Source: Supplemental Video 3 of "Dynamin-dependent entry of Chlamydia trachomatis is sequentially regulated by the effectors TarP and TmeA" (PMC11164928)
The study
The authors film Chlamydia elementary bodies (EBs, the infectious form) entering cultured cells, and test the roles of actin, the host GTPase dynamin 2 and two bacterial effectors, TarP and TmeA, using mutant bacteria and drugs.

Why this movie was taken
It compares wild-type bacteria with and without Ryngo 1-23 (40 µM), a small molecule that promotes dynamin oligomerization. Live Cos7 cells (monkey kidney, fibroblast-like) express GFP-actin (green). EBs of wild-type strain L2 ("CTL2 WT", red) are labelled with the dye CMTPX and added at 20 per cell. There are six small fields: the top row of three is mock-treated, the bottom row of three is Ryngo-treated, with a yellow line between the rows. The authors aligned the fields in time so they can be compared. Spinning disk confocal, 60x objective, one image every 20 s; the full recordings lasted 30 min, and this clip has 33 frames. No clock or scale bar is visible in the first and last frames.

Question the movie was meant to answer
How do the actin signal at the bacteria and the bacterial signal itself behave over time, and do they differ between mock and Ryngo 1-23?

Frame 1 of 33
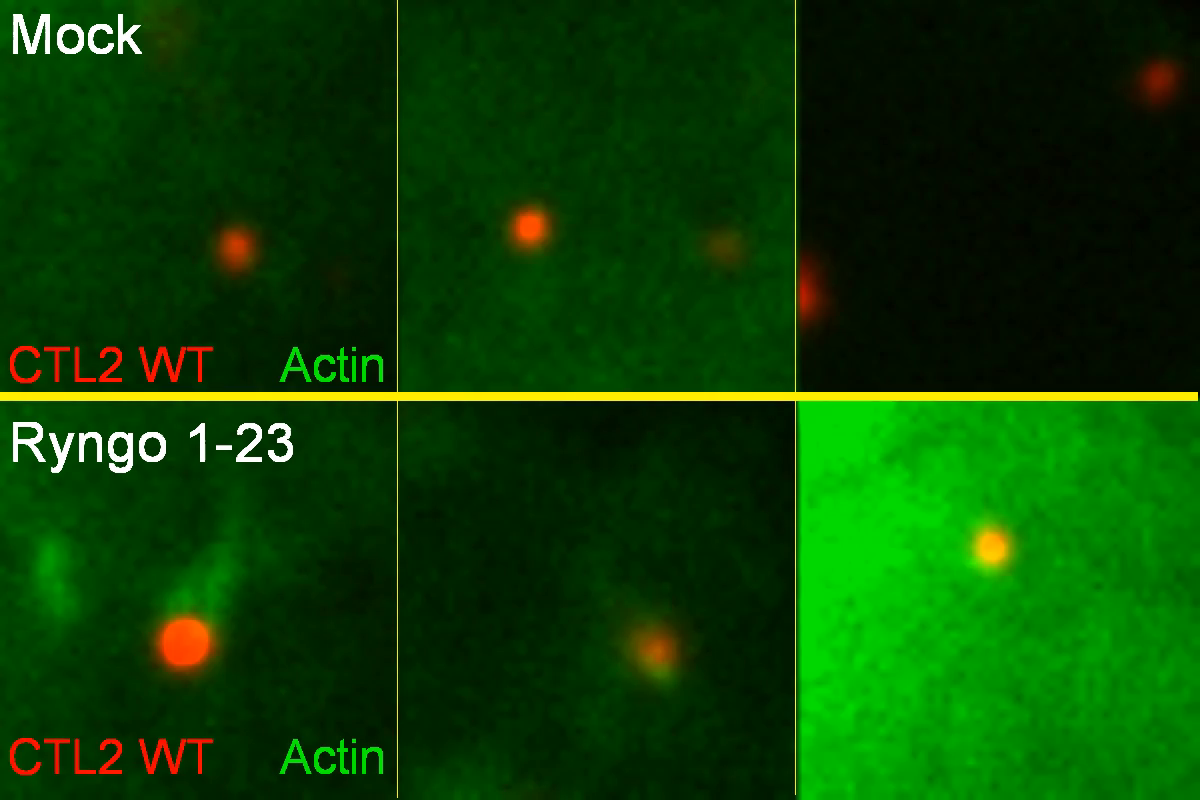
The scene pairs an infectious *Chlamydia* elementary body (EB) with the cortex of a Cos7 cell. An EB cannot force its way in. From other work, it binds the surface and injects effectors through its type III secretion system: TarP nucleates actin and recruits host regulators, while TmeA activates N-WASP, both feeding Arp2/3-driven branching. The resulting actin pushes membrane around the EB, and dynamin 2 is thought to help pinch the vesicle free (PMC12203932). Ryngo 1-23 favours dynamin oligomerization, so the experiment asks whether extra dynamin assembly alters actin recruitment or its turnover, and the fate of the CMTPX-labelled EB.

At the start, the first two mock EBs sit over cells with no clear GFP-actin gathering at them, consistent with bacteria that have not yet triggered an entry response. In the third mock field, where the cell carries very little GFP-actin, EBs lie only near the edges. In the Ryngo row, one EB touches a short actin streak, which could be an existing protrusion or cable since a similar one lies nearby, and a second carries faint actin on one side, perhaps early recruitment. The third lies in a cell so rich in GFP-actin that its overlap with actin cannot yet be called recruitment. Each EB is best compared with its own surroundings over time.

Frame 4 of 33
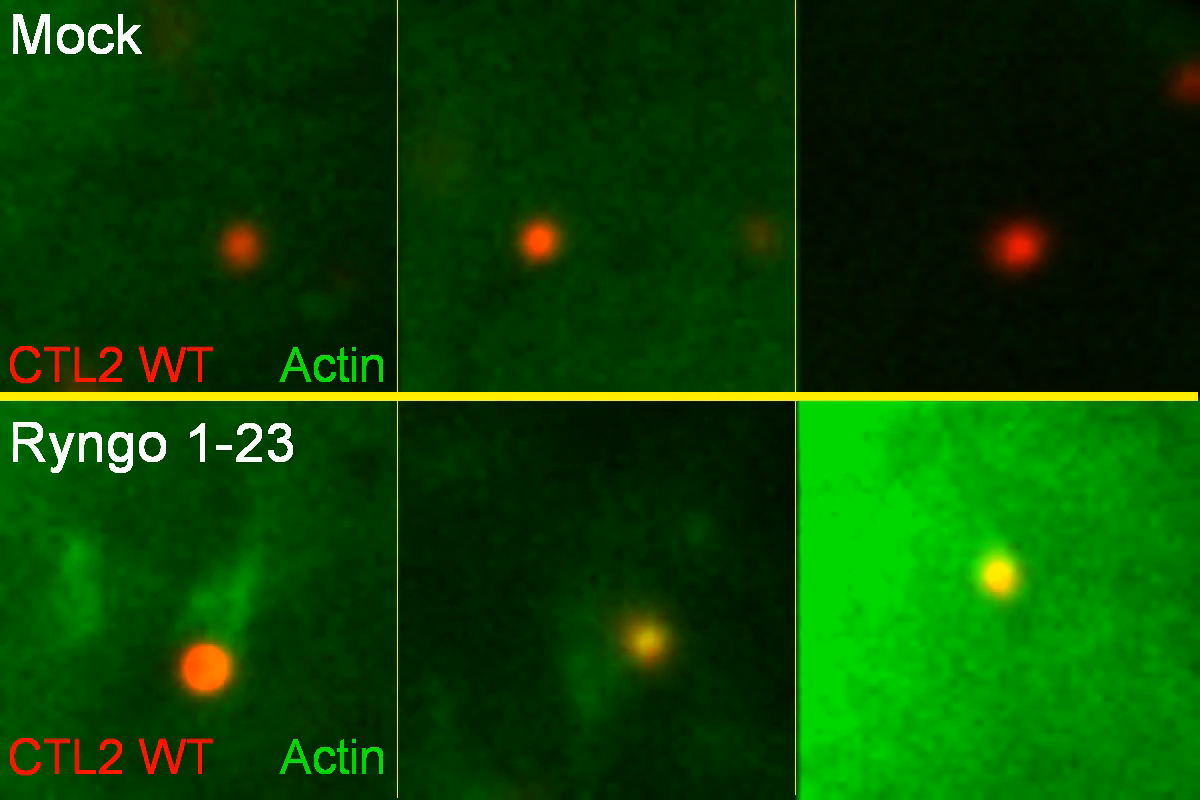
Actin is now being recruited at the Ryngo-treated EBs within about a minute. At the second EB, GFP-actin that lay mainly on one side comes to coincide with the bacterium, with a faint actin patch developing beside it. The third EB gains actin relative to CMTPX while its bright surroundings stay steady, so the overlap now looks like real recruitment. The first shows only a slight rise; its neighbouring actin streak broadens, and both streaks shift along with it, suggesting that cell or stage drift carries them together. TarP and TmeA signalling to Arp2/3 probably drives the local assembly.

The mock EBs gather no clear actin yet. The third mock EB appears at mid-field within one 20 s interval and then stays nearly put, consistent with a loose EB landing and attaching. Because the authors lined the fields up by the start of actin recruitment, this head start cannot show that Ryngo speeds recruitment.

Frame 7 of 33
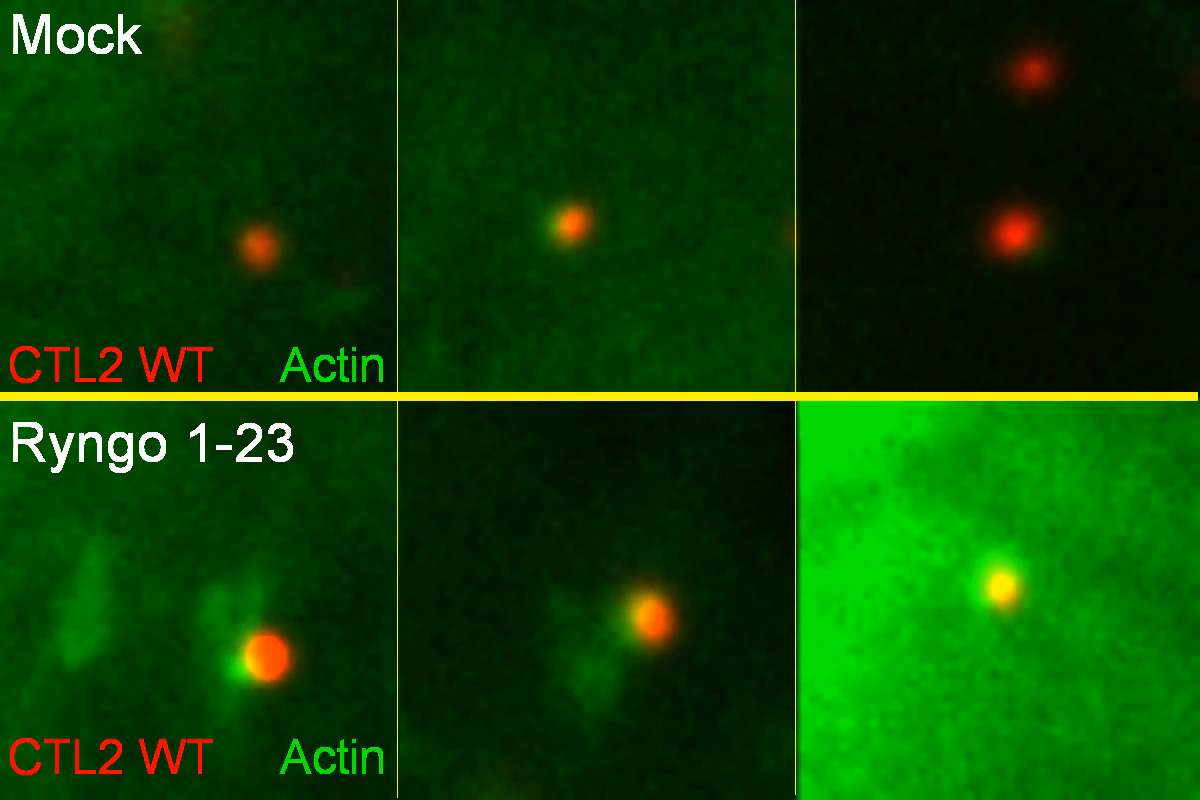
Actin now assembles at the first Ryngo-treated EB. A bright GFP-actin patch, only just visible 20 s earlier, builds against one flank of the bacterium, which suggests local nucleation, probably by effector-driven Arp2/3. The EB also moves well past the nearby streaks, so drift alone cannot account for its motion here; it is probably sliding on the surface or being pushed by actin.

At the second Ryngo EB, actin shifts from overlapping the bacterium to one side, while the patch beside it persists. The third keeps its actin, with a slight rim. One-sided actin could be an uneven cup.

The second mock EB now gains a thin actin crescent, so this response occurs without the drug. The first and third mock EBs show only a marginal rise in GFP-actin over the bacterium, perhaps the very start of recruitment. In the third field, a mobile EB comes alongside the resident and then lies apart from it, while one EB remains near the original site, consistent with firm attachment.

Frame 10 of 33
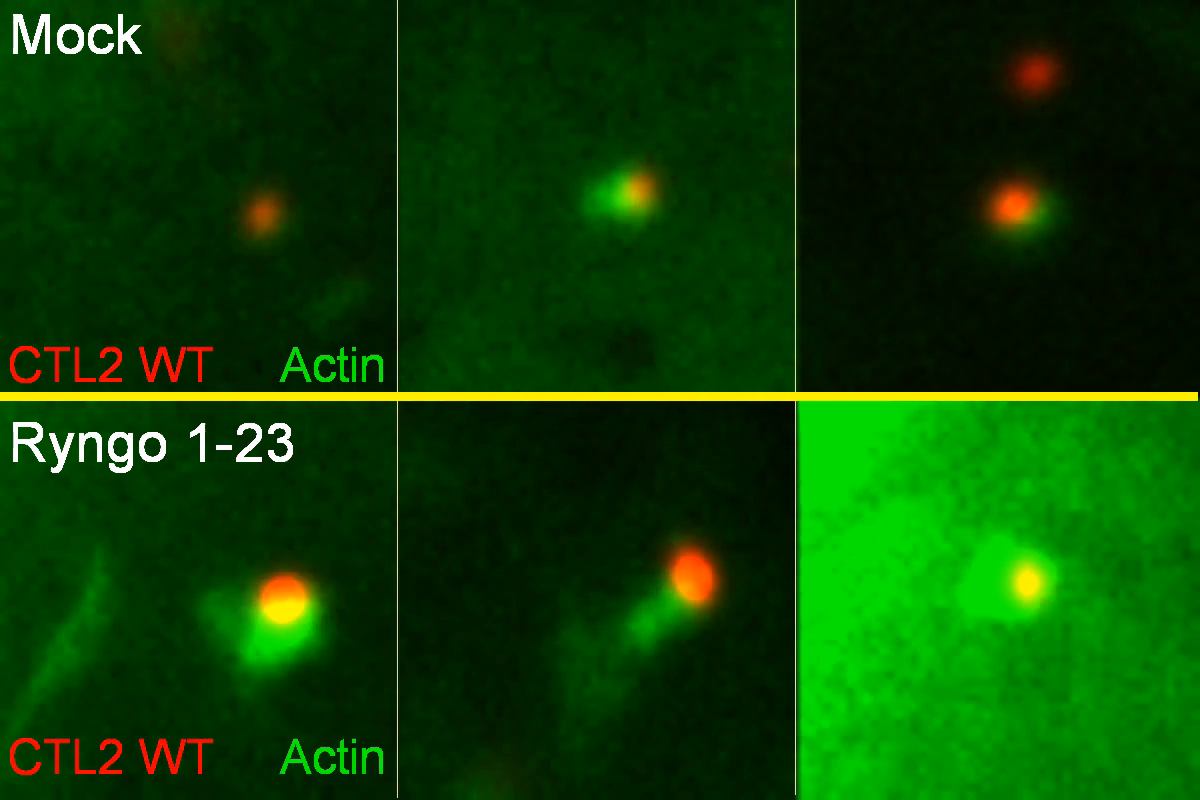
Actin assembly now becomes strong and one-sided at five of the six EBs, mock and treated alike, so the entry machinery is firing with or without Ryngo. At the second mock EB, the thin crescent grows into a patch, and the third mock EB gains clear actin along one flank. The first Ryngo EB's actin spreads into a broad, cup-like mass under half the bacterium. The second draws out a stalk, and the third gains a widening patch.

Each of these EBs moves away from its actin-rich side. Branched actin is probably pushing the EB or the membrane holding it, though an EB riding a protrusion would look similar. Because these patches grow over successive frames, channel delay is a poor explanation for the asymmetry.

The first mock EB is slower but not inactive: weak GFP-actin over the bacterium has built up gradually while its CMTPX stayed nearly steady. In the last 20 s both signals and the surrounding GFP-actin dip together, a brief focus shift. A faint patch nearby brightens and fades without joining it. The second mock EB's CMTPX dims while its cell's GFP-actin holds steady, so a field-wide focus shift is unlikely. No actin patch has clearly disassembled, so turnover cannot yet be compared.

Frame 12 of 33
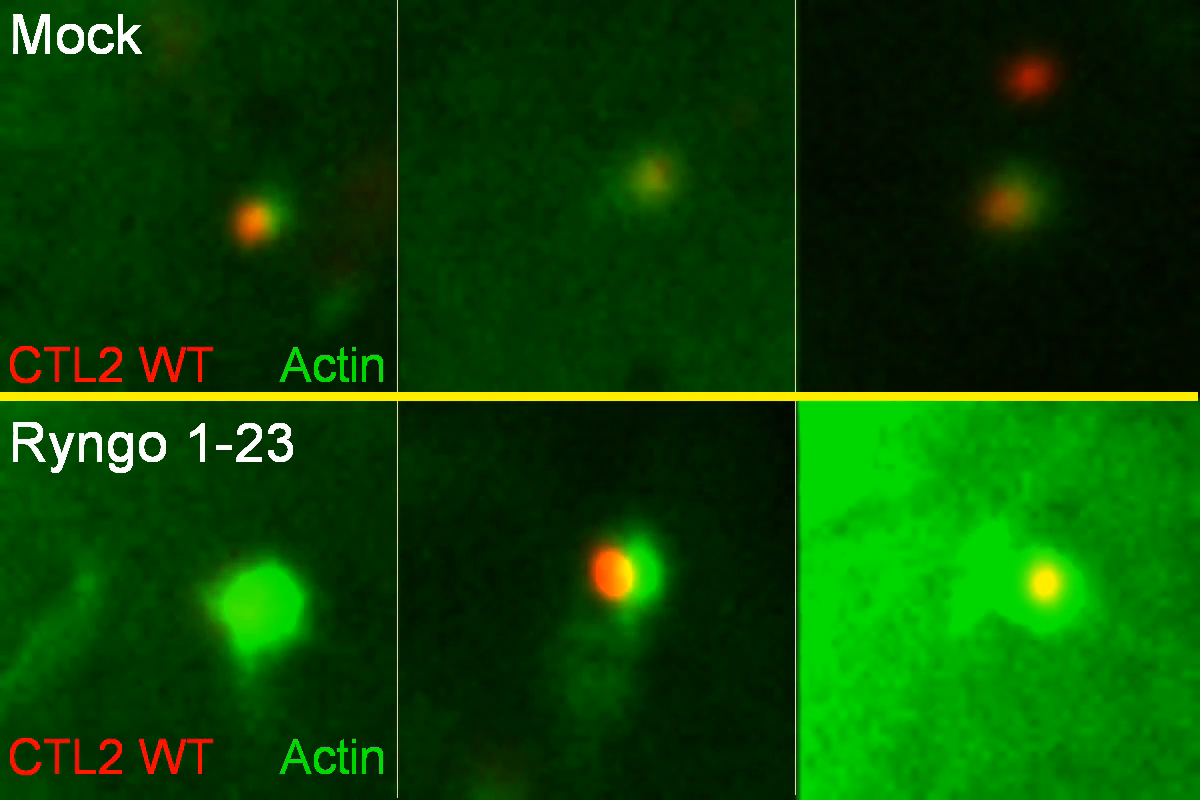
The mock EBs now show the first loss of entry actin, with their own CMTPX falling alongside it. At the second mock EB, GFP-actin collapses from a bright flank patch to a dim spot over the bacterium, and its CMTPX, which began to fall while actin was still high, stays weak. The third mock EB dims too, while its neighbour barely changes, so field-wide bleaching or a focus shift is unlikely. These EBs may be sinking inward from the focal plane, which could also remove some actin from view. The first mock EB's weak actin grows into its first clear flank patch.

The first Ryngo EB loses most of its CMTPX, about four fifths, within 40 s, while bright actin covers its site, consistent with the bacterium moving inward or out of focus, though detachment could look similar. The second stays bright; its stalk fades and actin switches flanks as the EB reverses direction. The third keeps its broad patch.

At the second Ryngo EB, actin sits closer to where the bacterium was 20 s earlier than to where it is now, as expected if filaments assemble or are left behind a moving EB.

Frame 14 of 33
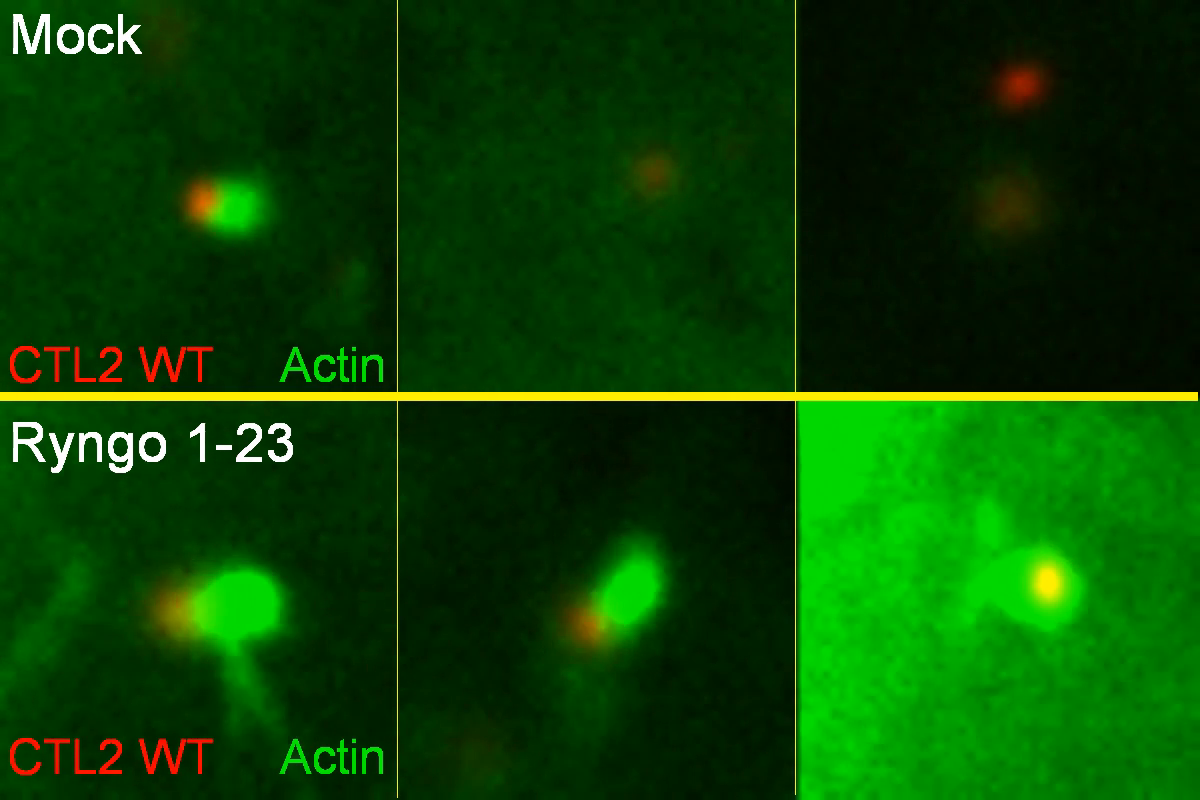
Entry actin is now disassembling at two mock EBs. At the second, GFP-actin falls to little above background while its CMTPX fades more slowly, so focal loss alone is a poor explanation; filament turnover after engulfment is likely. At the third, actin and CMTPX fall together by about three quarters and the CMTPX spot broadens, so this EB is probably also leaving the focal plane, and weak actin still surrounds it. The first mock EB is later in its cycle: its flank patch brightens sharply within the last 20 s as its CMTPX weakens.

At the Ryngo-treated EBs, actin still persists. The first EB's CMTPX returns beside its dense actin, so its earlier disappearance was not lasting internalization. A thin actin extension lengthens below it, then fades somewhat. The second EB's actin grows into an elongated mass while CMTPX drops steeply and the bacterium shifts away, compatible with pushing and inward movement. The third's broad patch contracts only slightly, and its CMTPX stays bright. The mixed timing within both groups prevents any drug conclusion yet.

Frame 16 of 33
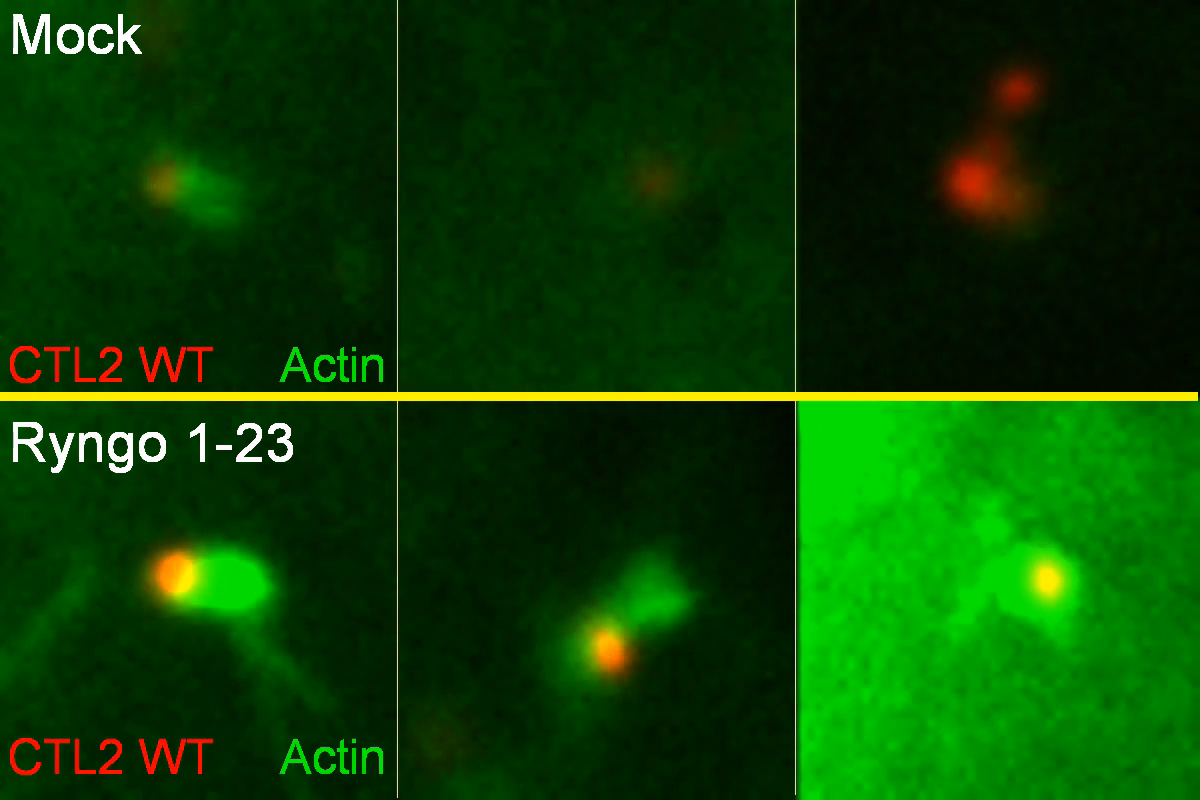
Entry actin is now being dismantled at the last mock EB as well. At the first mock EB, the GFP-actin patch that had just peaked loses nearly half of its brightness within 40 s, trailing as a diffuse tail behind the displaced bacterium. Its CMTPX falls by a similar fraction while the surrounding GFP-actin stays level, so filament turnover and movement of this entry site out of focus may both contribute. The second mock EB fades further without regaining actin. In the third field, an extra EB appears beside the dim resident within 20 s, probably a new arrival, so the jump in CMTPX there is not the resident re-emerging.

At the second Ryngo EB, the actin mass dims and splays while fresh actin gathers around the bacterium; its CMTPX recovers, arguing against lasting inward movement. The third's patch holds almost unchanged. The first EB is bright again and keeps dense actin, about three minutes after its patch appeared. This hints at prolonged actin retention and more persistent CMTPX with the drug, though three EBs per group cannot settle it.

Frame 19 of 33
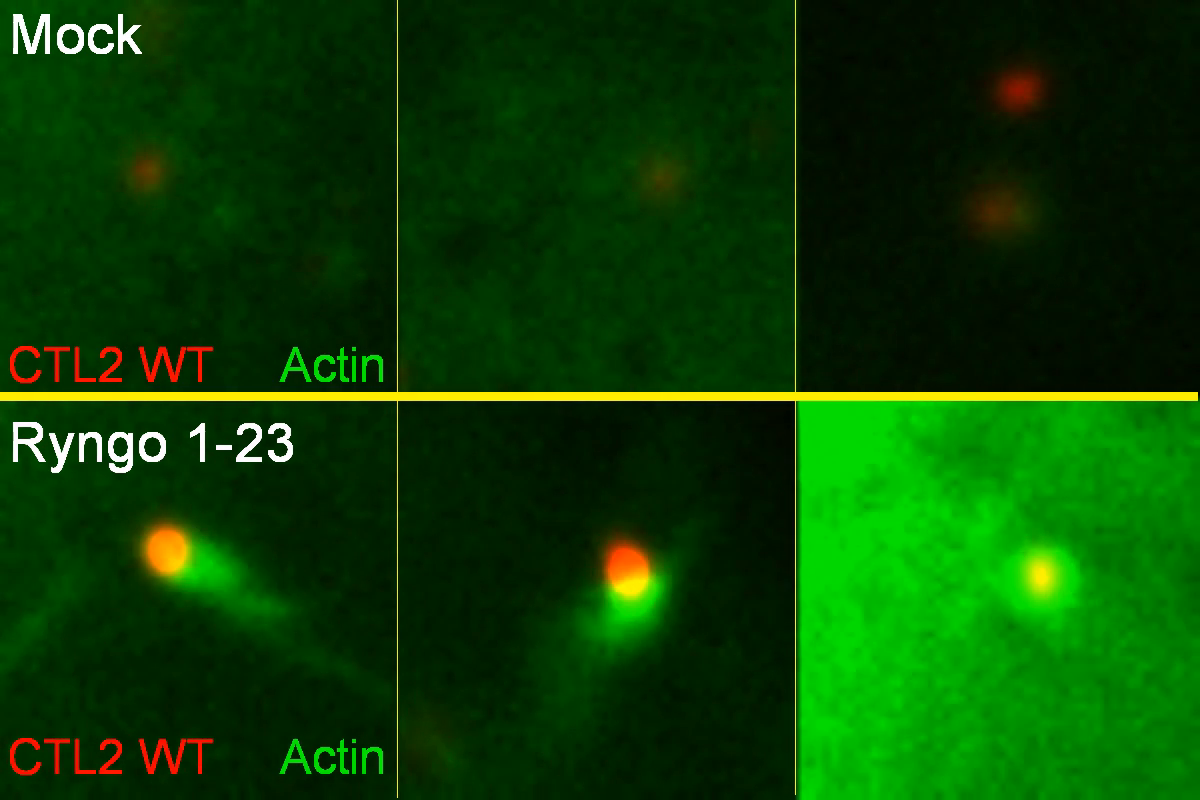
Entry actin is now gone or nearly gone at the mock EBs, while the Ryngo-treated EBs still carry strong actin and bright CMTPX. The first mock EB sheds its remaining actin tail within about 40 s, leaving a weak, slightly shifted spot like the second; its CMTPX now changes little while actin falls to background, which points to true filament turnover. Both are consistent with completed engulfment and inward movement. The third keeps a faint actin halo, about a quarter of its peak, around a dim, broadened CMTPX spot. The extra EB there disappears within 20 s, so it probably never attached firmly.

The first Ryngo EB's dense patch shrinks over the minute to a narrow tail running into the thin extension, while actin also stays over the bacterium. This dismantling weakens my suggestion of simple prolonged retention, but its CMTPX stays strong, unlike the mock EBs' at this stage. The second loses its old mass as new actin builds on the opposite flank; the EB moves away from it and brightens again, suggesting renewed recruitment rather than one cycle. The third's actin arms retract, leaving a compact collar.

From other work, dynamin 2 can bundle actin filaments (PMC9127447), so Ryngo may stabilize or re-trigger assembly, or delay inward movement. Three EBs per group cannot distinguish these.

